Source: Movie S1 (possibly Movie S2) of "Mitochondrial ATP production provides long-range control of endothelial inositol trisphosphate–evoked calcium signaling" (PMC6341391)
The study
The authors image the endothelium of small mesenteric arteries from male Sprague-Dawley rats, cut open and pinned flat, and ask how calcium signals in these cells are controlled and whether mitochondria play a part.

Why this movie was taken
It is part of the basic description of endothelium with no drug or mechanical stimulus. Cells are loaded with the calcium indicator Cal-520/AM (brighter when calcium rises). Left: grayscale fluorescence. Right: apparently the same field as a pseudocoloured, baseline-corrected signal, with dark/blue low and warmer colours high. Wide-field, x100 objective, room temperature; recorded at 20 Hz for about 1 min, with a clock in seconds. The field is about 133 µm wide; scale bar probably 20 µm.

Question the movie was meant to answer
Does calcium change in unstimulated endothelial cells, and if so, where, when and how far within the field?

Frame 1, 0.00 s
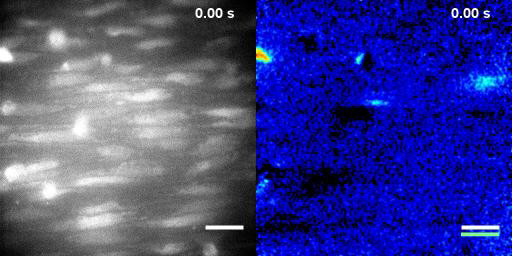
The living inner lining of a small mesenteric artery lies opened flat: a single layer of endothelial cells, elongated side by side along what is presumably the former direction of blood flow. In endothelium generally, cytosolic calcium is kept low by pumps and rises when IP3 receptors release it from the endoplasmic reticulum or when plasma-membrane channels admit it. These rises drive nitric oxide production and open calcium-activated potassium channels, relaxing the underlying muscle; mitochondria can shape them by taking up calcium, supplying ATP or signalling to release sites. Here nothing is added, so the recording asks whether the cells generate calcium signals on their own and how far these spread.

Most of the layer is quiet at this moment. The brighter ovals of raw Cal-520 fluorescence are probably the thick, nucleus-containing cell centres, and reflect dye load and thickness as well as calcium. After baseline correction, only a few separate sites stand above rest: a narrow streak and a broader, fainter patch, both plausibly local rises within single cells. The strongest signal, at the field edge, overlies a compact bright body, and another spot has a dark partner beside it, so slight movement could explain either. Darker cell-sized areas lie below their reference level, perhaps because those cells are more active at other times.

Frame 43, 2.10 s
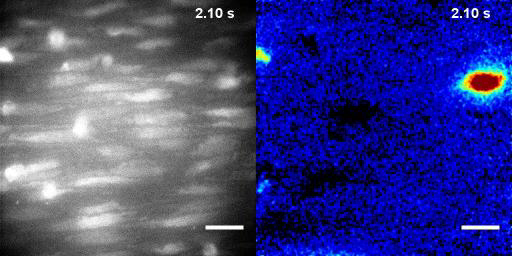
One endothelial cell fires a calcium signal without any stimulus. The broad patch noted earlier was slowly dimming, perhaps the tail of a previous rise, when a small focus appeared at its margin by 1.40 s. By 1.80 s the signal filled an oval, and it has since lengthened along the cell's axis to a core roughly 17 µm long. The same cell brightens in raw Cal-520 fluorescence without shifting, so this is a calcium rise rather than movement.

A point-like start followed by rapid expansion suggests IP3 receptors opening at one cluster, the released calcium then recruiting neighbouring receptors; entry through a membrane channel could look similar at first. Adjacent cells stay near rest, and the fainter halo may be largely out-of-focus light, so there is no clear spread between cells.

Elsewhere, the narrow streak has faded to rest, consistent with calcium clearance after a brief local event, and a weak rise has appeared at the lower field edge.

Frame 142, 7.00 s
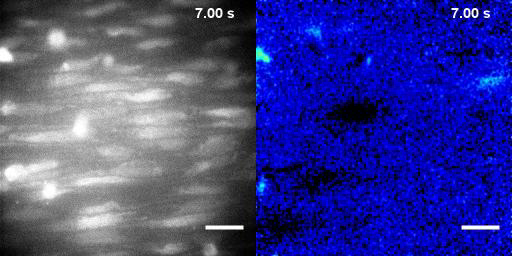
The firing cell completes its calcium transient and recovers almost fully. The rise is largest around 2.80 s, when its strong core extends about 22 µm along the cell, then shrinks in place to a faint trace by 7.00 s. The rise took roughly 1.5 s and the decline about 4 s (half gone 1.5 s after the peak), as expected if release is regenerative, then ends while SERCA and plasma-membrane pumps clear calcium more slowly. The signal lingers longest in the middle and in a small focus toward the field edge, perhaps from uneven release or cell thickness.

A second, smaller streak, about 16 µm away and probably in a neighbouring cell, forms a focus by 3.50 s, peaks at 4.00 s and is gone by 5.40 s. Its delay could reflect communication between the cells, but no front crosses between the two, so independent firing is equally plausible. That site now lies below its reference level, yet its raw Cal-520 has only returned to about where it started, so this is rest rather than an undershoot.

A third, tiny site, cut off by the lower lateral field edge, flashes at 3.10 s and fades over the next second or two. The weak rise at the lower field edge has also faded. A new tiny spot with a dark partner probably reflects movement.

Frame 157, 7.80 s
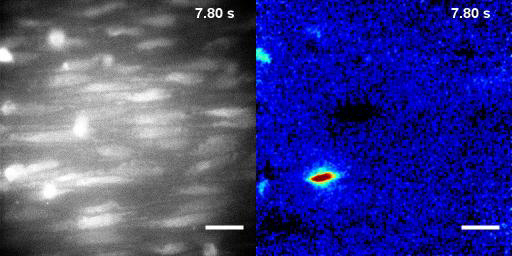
A second endothelial cell, roughly 100 µm from the first, now fires spontaneously. Its cytosol is still below reference at 7.00 s, climbs toward that level, shows a faint rise at 7.30 s and a distinct focus by 7.40 s. By 7.60 s a strong core has formed, and it lengthens along the cell to about 10-13 µm at 7.80 s, still growing. Raw Cal-520 brightens at the same place without a shift, supporting a real calcium rise.

A local start that strengthens within about 0.2 s, then expands, again fits IP3 receptors recruiting one another, although channel entry cannot be excluded. No signal crosses the quiet cells between the two sites, so this cell probably fired independently.

Its earlier darkness supports the idea that below-reference areas mark the resting level of cells active at other times; the large central one remains silent. Meanwhile the first cell's residual calcium signal clears nearly to rest, and the tiny paired spot vanishes, consistent with movement.

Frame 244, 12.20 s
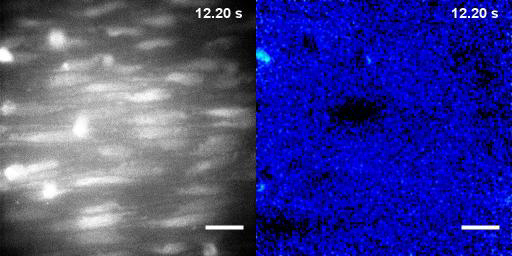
The second cell completes its calcium transient and returns nearly to rest, while no other cell visibly fires. At 8.50 s its intense core is still about 11-13 µm long, but the weaker signal has lengthened to roughly 25-30 µm, mainly toward one end of the cell. The signal is clearly falling by 9.20 s, faint by 10.00 s and hard to see by 11.40 s, although raw Cal-520 keeps a slow tail of a few per cent of the peak.

The last trace, at 10.70 s, lies about 13 µm from the starting focus, on the side toward which the signal extended. Calcium therefore probably spread within the cell by diffusion, with or without recruiting more IP3 receptors, while pumps cleared the origin first. Mitochondrial uptake could contribute, but is not tested here. The neighbours stay near rest, so any calcium passing to them remains undetected.

The main part of this transient lasts about 3.5 s, against 5-6 s in the first cell. The first cell now looks below reference, but its raw Cal-520 is still settling slowly toward a plateau, so this is late recovery rather than an undershoot. The dark central cell remains silent.

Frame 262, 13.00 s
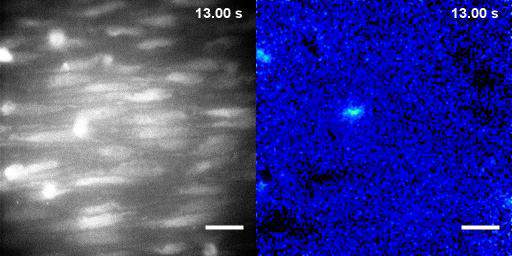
The central cell, silent and below its reference level until now, fires a calcium signal of its own. At 12.40 s a small part of its dark area has already risen. By 12.60 s this site is a distinct focus about 4 µm wide, strongest around 12.80 s. By 13.00 s the peak has weakened while the signal has widened along the cell to about 13 µm. Raw Cal-520 brightens there without a visible shift.

This early dimming suggests that release or entry at the site is already slowing as calcium diffuses away and is buffered or pumped out. IP3 receptor release remains the likelier source, probably with less recruitment than in the earlier cells.

The roughly 30 µm dark area also rises to reference, its far side last, so calcium may reach more of the cell than the bright patch suggests, although out-of-focus light may contribute. This strengthens the link between below-reference areas and intermittent activity. Neighbours show no spreading front.

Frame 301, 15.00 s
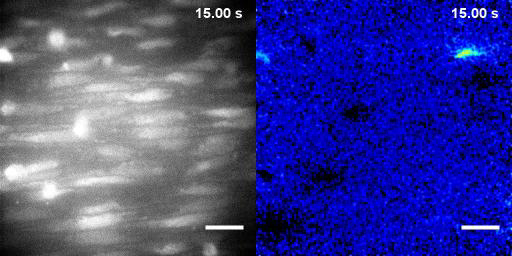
The bright part of the central cell's calcium signal ends quickly, while another endothelial cell about 65 µm away begins a much stronger one. The central signal is faint and spread out at 13.40 s and hard to see by 14.00 s, a visible duration of about 1.5 s, which supports the idea that it recruited few IP3 receptors. A compact patch at its focus then looks below reference, but raw Cal-520 there is still about a quarter of the peak above its level before firing. The cell has therefore not undershot; it is still clearing the last of the released calcium.

The new firing begins as a faint point at 14.00 s and has an intense core by 14.40 s, consistent with regenerative IP3 receptor release. It starts from the same place, within about 1 µm, as the small streak that peaked at 4.00 s beside the first cell. The first cell stays silent this time, so the site does not need it in order to fire. The core is strongest around 14.60 s. By 15.00 s it has weakened while the weaker signal reaches about 15-19 µm along the cell, mainly toward the nearer field edge, so release is probably waning as calcium diffuses away. The intervening cells stay near rest, which argues against a wave from the central cell.

The tiny site at the lower lateral edge also flashes again at about 13.50 s.

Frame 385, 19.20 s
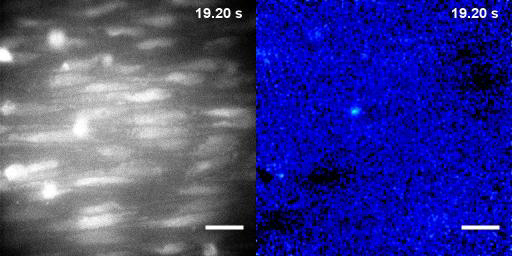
The central cell fires twice more from the same small site: weakly at about 16.80 s and more strongly from 19.20 s, after intervals of roughly 4 and 2.7 s. The release points coincide within about 1 µm, suggesting a preferred site, perhaps a sensitive IP3 receptor cluster that recovers between firings. The weaker event merely lifts the dark area to reference in the corrected signal, yet raw Cal-520 shows a clear focal rise, about 40% of the first event. Each new firing also begins before the previous one has cleared, so raw calcium signal between events stays slightly above its original rest.

Meanwhile, the strongly firing cell near the field edge clears quickly, with half of its signal lost in 0.8 s: it is diffuse and faint at 15.70 s and gone by 16.40 s. Its area looks below reference by 17.80 s, but raw Cal-520 is simply back near its level before firing.

Weak local rises also appear elsewhere. One, about 14 µm from the central site at 15.70-16.60 s, lies where the narrow streak was seen at the start; another, 10 µm away at 17.00-17.80 s, is about 11 µm long. Both are probably in neighbouring cells. The small site at the lower lateral edge flickers a third time. Cell-to-cell signalling is possible, but no connecting front links these rises to the repeat firing.

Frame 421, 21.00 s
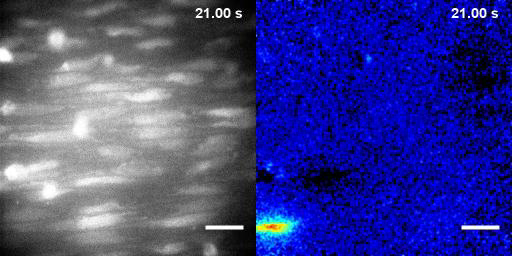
The central cell's third brief calcium signal ends, and a cell about 75 µm away, at the opposite lateral field edge, fires much more strongly. The central signal widens to about 11 µm at 19.50 s, then turns diffuse and is hard to see by 20.40 s. It is as small and brief as the first event, which strengthens the case for a preferred site with limited IP3 receptor recruitment, although raw Cal-520 there stays somewhat above the cell's earliest resting level.

The edge cell is below reference until 19.50 s. A focus a few micrometres wide appears by 19.80 s, and by 20.10 s it is an intense core. The core lengthens both ways along the cell by 20.40 s, reaching the field edge. This speed fits regenerative IP3 receptor release, though channel entry could trigger it. By 21.00 s this core weakens while the fainter signal still reaches at least 22 µm, so release at this focus is probably slowing as calcium diffuses and pumps clear it.

No front links the two cells, which probably fire independently. The first two active cells stay at their low resting level without refiring. A new tiny spot with a dark partner suggests movement.

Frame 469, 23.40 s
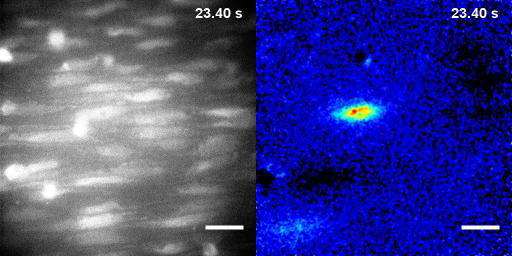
The edge cell releases calcium from a second place before clearing, while the central cell begins a stronger, sustained event. In the edge cell the first focus is fading when a separate focus, about 9.5 µm farther inward, ignites at 21.30-21.40 s, peaks near 21.70 s and drives signal farther along the cell. Because the peak jumps from one place to the other instead of sliding between them, this looks like one IP3 receptor site recruiting the next about 1.3 s later, through diffusing calcium or IP3. The signal then fades to a diffuse trace about 30 µm long.

The central event starts as a point at 21.40 s, has a strong core by 21.80 s and reaches about 26 µm, with raw Cal-520 brightening in place. Its starting focus lies within about 1 µm of the cell's brief firings, so the same site now recruits far more release. The cell had not fully cleared its previous event: raw signal was already about 12 counts above first rest, against roughly 28 for the first brief peak. Residual calcium or IP3 may therefore have made the receptors more sensitive. The signal stays high for over 1.5 s, and near 23.40 s the starting focus brightens again, probably renewed release outpacing the pumps.

The two starts fall within 0.2 s across about 70 µm without any front between them, far too fast for diffusing calcium, so coincidence remains likely.

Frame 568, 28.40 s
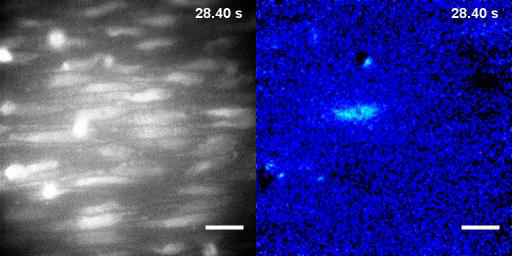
The central cell keeps its calcium raised for about 7 s, far longer than the 1.5-6 s transients before it, probably because release keeps recurring. Its signal declines unevenly: the starting focus brightens again at about 25.30 s and 27.70 s, within about 2 µm of the 23.40 s site. By 28.40 s the focus has dispersed into a weaker signal about 24 µm long. This supports repeated opening of one IP3 receptor cluster, here at intervals of roughly 2 s, while diffusion and pumps spread and clear the calcium; local entry remains possible.

The lateral edge cell's inner signal fades to a weak remnant by 24.20 s, and then its outer focus fires again: a weak rise by 24.60 s becomes an intense core at 25.90 s, and is nearly gone by 27.50 s. This firing starts within 1 µm of the cell's first focus but is weaker and does not ignite the inner site, suggesting partial recovery of its release machinery.

Between them, the below-reference area of the second cell to fire, quiet since about 10 s, rises to reference by 28.40 s, with a tiny spot near its earlier starting point, possibly the start of another event. No front connects the three sites.

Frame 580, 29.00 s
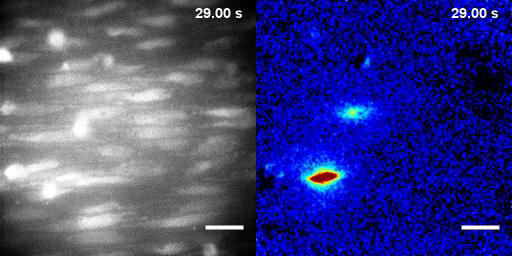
The second cell to fire, about 38 µm from the central one, fires again after roughly 21 s of silence, and its calcium signal is still growing. A faint spot at 28.40 s marks the starting point, within about 1 µm of where its first transient began. By 28.60 s it is an intense focus about 5 µm long, and the core lengthens along the cell to about 10 µm by 28.80 s and 14-15 µm by 29.00 s. Raw Cal-520 brightens there without a shift. The repeated origin suggests a fixed IP3 receptor cluster; in HeLa cells, IP3-evoked puffs likewise recur at a few immobile clusters [PMC8302619]. The rapid, then slower expansion fits a small initial release recruiting nearby receptors, though a channel opening could have triggered it. The surrounding halo is probably diffusing calcium plus out-of-focus light.

The central cell fades slightly until 28.60 s, then a focus reappears in its signal by 28.80 s and strengthens, so its release recurs yet again, prolonging the event beyond 7 s. This follows the neighbour's start, but the tissue between stays near rest and the cell was already pulsing, so coincidence is likelier than spread from cell to cell.

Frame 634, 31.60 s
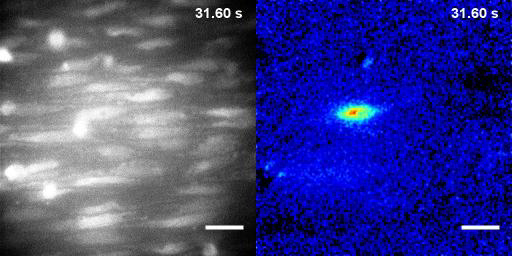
The central cell keeps releasing calcium in pulses, while its neighbour completes one transient and recovers. The central cell's signal dims and disperses by 29.80 s, then a focus flares by 30.30 s, spreads out by 30.80 s and sharpens again by 31.60 s. These foci lie within a micrometre or two of the 29.00 s one, about 1.3 s apart. This suggests a single IP3 receptor cluster that opens, closes (perhaps inhibited by its own calcium) and recovers before the cell is cleared. Steady IP3 or local channel entry could sustain it. The event has now lasted about 10 s.

The neighbour's core lengthens to about 19 µm by 29.40 s, is weakening by 30.30 s, and by 30.80 s is a faint signal about 30 µm long, nearly gone by 31.60 s. This repeats the size and course of its first transient (half lost in 1.5-1.6 s both times) and fits one regenerative release followed by diffusion and pumping.

One central pulse coincides with the neighbour's peak near 29.00 s, but the next two come at the same 1.3 s spacing while the neighbour is recovering. With no bridging signal, the rhythm looks like the central cell's own.

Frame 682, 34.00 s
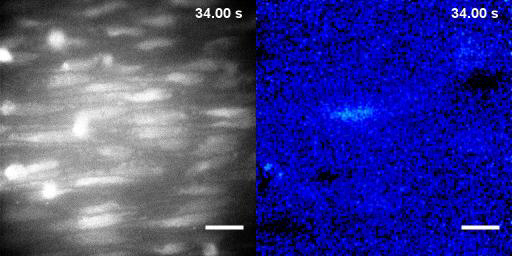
The central cell apparently stops pulsing and recovers, while a cell about 65 µm away fires a single strong calcium transient. In the central cell, the last focus fades steadily from 31.60 s to a faint streak about 24 µm long at 34.00 s. No new focus appears for 2.4 s, although the last four came about every 1.3 s and the earlier ones about every 2 s. Repeated release has therefore probably failed, perhaps through falling IP3, depleted local stores or slower receptor recovery, leaving the pumps to clear a signal that has lasted over 12 s.

The other cell is silent at 31.40 s, has a core about 10 µm long by 32.00 s, and peaks near 32.40 s. It then weakens at its origin while extending toward the nearer field edge, leaving a diffuse trace at 34.00 s. Its starting point lies within about 1 µm of the firings that peaked at 4 and 14.6 s, so this is the third event from one site, with nearly the same decay (half lost in 0.8-0.9 s) each time. A reusable release site and a constant rate of calcium removal would explain this.

The intervening cells stay near rest. The firing site of the central cell's recovered neighbour looks dark again as it approaches its resting level.

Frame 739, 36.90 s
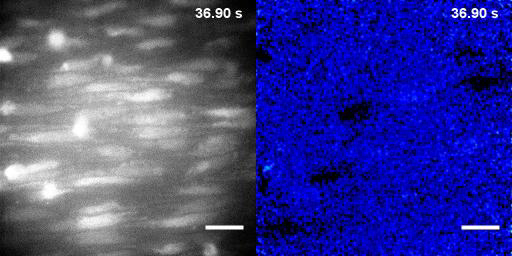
The endothelium enters a lull: the central cell continues to recover from its long calcium event and no cell starts a strong one. The central signal is a faint haze at 34.50 s and hard to see by 35.00 s, with no new focus, which supports the view that repeated release has stopped and that removal by SERCA and plasma-membrane pumps now dominates. The cell's middle then falls below its reference, from a small patch around 35.50 s to one about 15-18 µm long at 36.90 s. This is not an undershoot: raw Cal-520 there is still about 20% of the event's peak above the level before the cell first fired, and still falling. The long event has raised the cell's own reference, so incomplete clearance looks dark. Recovery to rest therefore takes longer than the bright signal suggests.

The cell that fired at 32 s also recovers by about 34.50 s, and part of its area looks below reference by 36.40-36.90 s, again at about its ordinary resting level.

A very weak rise, under 1%, appears about 30 µm from the central site around 36 s, without a clear focus. It is too small to tell local calcium entry from slight spread or a fluctuation.

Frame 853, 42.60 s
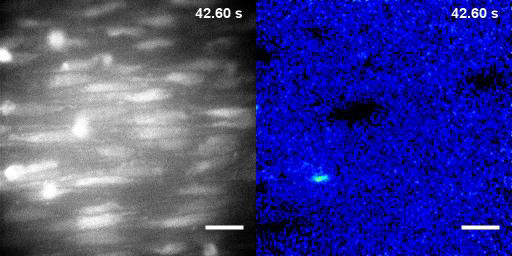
The lull ends as previously active cells fire again and one other site gives a weak rise. The central cell fires first: raw Cal-520 rises at its usual focus from about 38.00 s, peaks at 38.60 s and decays within 2 s. The event is weak, roughly half the size of its first one, and starts from a low resting level, so the corrected signal barely passes reference before the area darkens again over about 26 µm. The release site has thus recovered from the long event within about 7 s of its last pulse, though only for a small release.

The cell about 65 µm away, which fired at 4, 14 and 32 s, gives a weak first step at 38.60 s, then an intense core about 10 µm long by 39.80 s, fading toward the nearer field edge by 41.60 s. A fourth firing there, after unequal intervals of roughly 11, 18 and 7 s, suggests a reusable but irregular release site, probably an IP3 receptor cluster. A fainter, diffuse rise at another field edge, about 60 µm away, runs almost in parallel. Three sites thus rise within about a second, yet no front joins them; coincidence is likely, but a shared stimulus cannot be ruled out.

The central cell's neighbour, which fired at 28 s, rises above its dark resting level by 41.60 s and shows a focus about 8 µm long at 42.60 s. The earlier weak rise fades without developing a focus.

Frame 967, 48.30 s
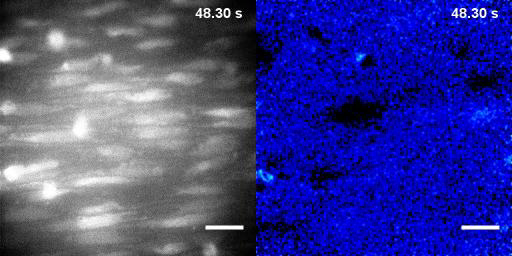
The central cell's neighbour completes its third strong calcium transient, about 14 s after its second and 35 s after its first, from the same site within about 1 µm. Its focus becomes an intense core about 16 µm long by 43.60 s, with weaker signal reaching about 27 µm along the cell. By 44.50 s the core has weakened, and the signal is diffuse at 45.40 s and nearly gone by 46.40 s. The three transients have similar peaks and each loses half its signal in about 1.5 s, supporting a reusable IP3 receptor cluster that releases a similar amount of calcium each time, followed by steady removal.

A patch at the firing site looks below reference from 47.40 s, but raw Cal-520 is only back near its resting level, so there is no undershoot. The central cell stays low and silent throughout, despite strong activity some 38 µm away, so no spread is detectable.

A faint, diffuse rise near the opposite field edge becomes visible from 46.40 s, without a focus. Raw Cal-520 has crept up there over many seconds, so slow entry or leak fits better than a release event. The outline around a compact bright body and the spot with a dark partner probably reflect slight movement.

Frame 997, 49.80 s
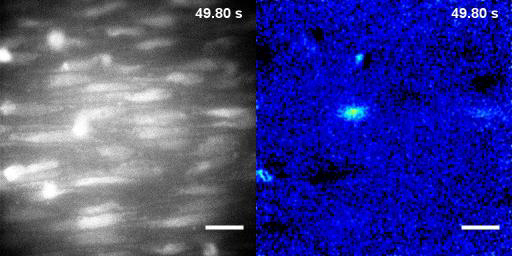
The central endothelial cell fires again about 11 s after its weak 38.60 s event, and more strongly, so its release machinery has recovered further from the 12 s event. The cell stays below reference, at its resting level, over about 28 µm until 49.00 s, then shows a focus about 4-5 µm long at 49.30 s, at its usual release site. By 49.60 s the focus has become an intense core within a signal about 11 µm long, and raw Cal-520 brightens in place. This point-like start again fits one IP3 receptor cluster recruiting others. By 49.80 s the peak has already weakened while the signal widens to about 16 µm, so release is probably slowing as calcium diffuses, though renewed pulses could follow.

Most of the surrounding dark area returns to reference by 49.60 s, probably as calcium reaches more of the cell. The recovered neighbour's dark patch lengthens instead as the cell settles to rest, and no signal bridges the two. Near the opposite field edge, the faint rise persists along its cell without a focus.

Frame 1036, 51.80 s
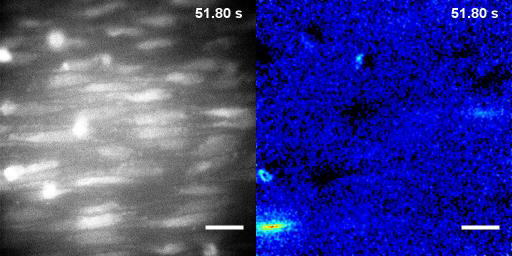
The central cell's visible calcium signal ends quickly, while a cell about 73 µm away, at the lateral field edge, fires much more strongly. The central signal spreads and fades by 50.40 s and is hard to see by 50.80 s, about 1.5 s after it began. No renewed focus appears, so this resembles the cell's brief firings, not its 12 s event: probably one short release from the IP3 receptor cluster, soon diluted and pumped away. Its area looks below reference again by 51.80 s while raw Cal-520 is still settling toward rest, so there is no undershoot.

The edge cell, below reference until about 50.40 s, shows a focus some 4-5 µm long at 50.80 s and an intense core by 51.10 s. The core lengthens to about 16 µm by 51.40 s, then weakens as fainter signal extends inward along the cell, suggesting that regenerative release is waning at this focus. It starts within about 1 µm of the outer focus that fired near 20 and 26 s, so the same site has now recovered.

Nothing bridges the two cells. The faint rise near the opposite edge persists beyond 5 s without spreading, perhaps a low, steady leak or entry.

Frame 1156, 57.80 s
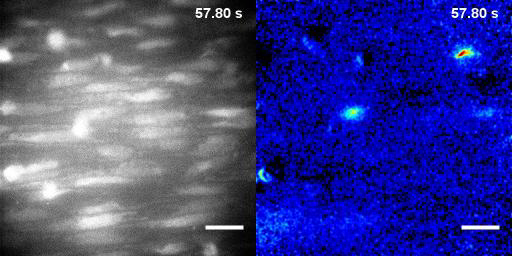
Three previously active cells fire again, and the lateral edge cell repeats its earlier sequence: outer focus, inner focus, then the outer focus again. As the outer signal wanes, a separate focus about 9.5 µm inward ignites by 52.80 s, peaks at 53.20 s and stretches the core to about 18-25 µm by 53.80 s. This is the same inner site as at 21.40 s, now firing about 2 s after the outer one instead of 1.3 s. It again suggests that one IP3 receptor site recruits the next, with a variable delay. The signal is diffuse at 54.80 s, yet an intense, compact focus reappears at the original outer site at 55.80 s and is fading by 56.80 s. This refiring stays mostly near the field edge, perhaps because receptors or stores farther inward have only partly recovered. A very faint haze beyond the cell could be weak coupling or out-of-focus light.

At about 57.30 s the central cell and the cell about 65 µm away, last active near 39 s, both begin to fire from their usual sites after phases at rest. The same pair rose together near 38.60 s, but the tissue between them stays near rest and most of their other firings are separate, so coincidence is still likelier than spread. The opposite edge's faint rise persists.

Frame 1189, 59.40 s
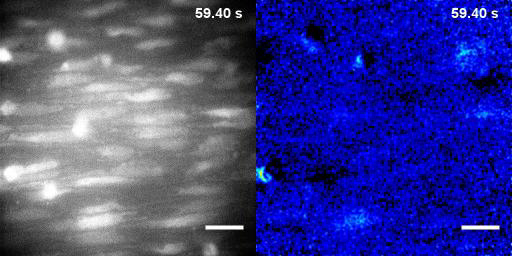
The central cell and the cell about 65 µm away both end their calcium transients, but on different schedules. The central signal is strongest at 57.80-58.00 s, spreads along the cell by 58.30 s and is almost gone by 59.10 s without a renewed focus, matching its small, brief events. The other cell's core stays intense until about 58.30 s, then disperses into a diffuse trace by 59.40 s. This fifth firing again suggests a reusable IP3 receptor cluster, with stronger recruitment than in the central cell, followed by diffusion and pumping. The central cell's recovered neighbour stays below reference, at its resting level, and nothing bridges the three.

The lateral edge cell's signal has faded by 58.60 s. The faint haze about 45 µm inward instead strengthens into a diffuse rise roughly 18 µm long by 59.40 s, so spill-over light from that cell now looks unlikely. Weak coupling or independent slow release remain possible.

Across the minute, unstimulated cells fire repeatedly and irregularly, with the clear signals confined mainly to single cells.

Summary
Unstimulated endothelial cells generate repeated, irregular calcium signals, each starting at a small focus and usually staying within one elongated cell. Five cells fire clearly, and four of them reuse fixed release sites. The first cell fires near 1.4 s and not visibly again. A second starts near 7.3, 28.4 and 42.5 s, always from one point about 38 µm from the central site. The central cell gives brief events starting near 12.4, 16.4, 19.1, 38.0, 49.3 and 57.3 s, and from the same point a pulsing event of over 12 s from 21.4 s. A cell close to the first peaks near 4, 14.6, 32.5, 40 and 58 s. The lateral edge cell fires near 20, 26, 51 and 55.8 s from an outer focus, and near 21.4 and 52.8 s from an inner one. A tiny site at the opposite lower edge flashes near 3, 13.5 and 15.7 s.

Fast local onset and slower decay fit IP3 receptor release from the endoplasmic reticulum, then diffusion and pumping. In this tissue, other work records spontaneous events without external calcium and ascribes them to IP3 receptors [PMC6891240]. Entry through TRPV4 can also trigger such release [PMC6692577]. Neither source nor mitochondrial role is tested here.

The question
Yes: calcium changes spontaneously, and the movie shows this clearly. Activity comes from scattered cells and is mostly not synchronised. The central cell is at its dark resting level at 0.00 s, has a local signal at 13.00 s, a longer one at 28.40 s and is low again at 42.60 s while its neighbour fires. Most of the layer stays near rest.

How far signals travel is answered only partly. Cores usually span about 5-25 µm and fainter signal up to about 30 µm, within what appear to be single cells, and I saw no front crossing between cells (29.00, 43.60 and 51.10 s). The central cell and the cell 65 µm away rise together near 38.6 and 57.3 s without a front, which may be coincidence. Cell borders are unmarked, out-of-focus light blurs the edges, and weak rises, as at 59.40 s, leave subtle coupling possible. Slight movement probably explains the signals around compact bright bodies.

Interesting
One site in the central cell gives brief events but also one lasting over 12 s, with foci returning every 1.3-2.4 s. Before the long event, three brief firings came in quick succession, each before the last had cleared, so residual calcium or IP3 may have primed the receptors. Only one long event occurred, so this is a guess. Uncaged IP3 in paired pulses, IP3 receptor block and calcium-free solution would test it.

The lateral edge cell twice fires in the same order: an outer focus, then an inner one about 9.5 µm away after 1.3 or 2 s, then the outer one alone about 5 s after its first peak. The peak jumps between the two places, which suggests relay between release sites, with the inner one recovering more slowly. Two examples make this suggestive only. An endoplasmic reticulum calcium sensor, or local paired IP3 uncaging, could separate store depletion from receptor refractoriness.

Active cells look below reference between events, but they do not undershoot. Raw Cal-520 returns to, or stays slightly above, its level before firing in the central cell and in its neighbour; the dark patch is rest seen against a reference raised by the cell's own activity. Removal is also reproducible: half the signal is lost in 1.5-1.6 s in the second cell and 0.8-1.0 s in the five-times-firing cell, whatever the interval. Each cell may therefore have its own clearance rate, through pumps, buffers, shape or mitochondrial uptake. Blocking SERCA, plasma-membrane pumps or mitochondrial uptake would show which.

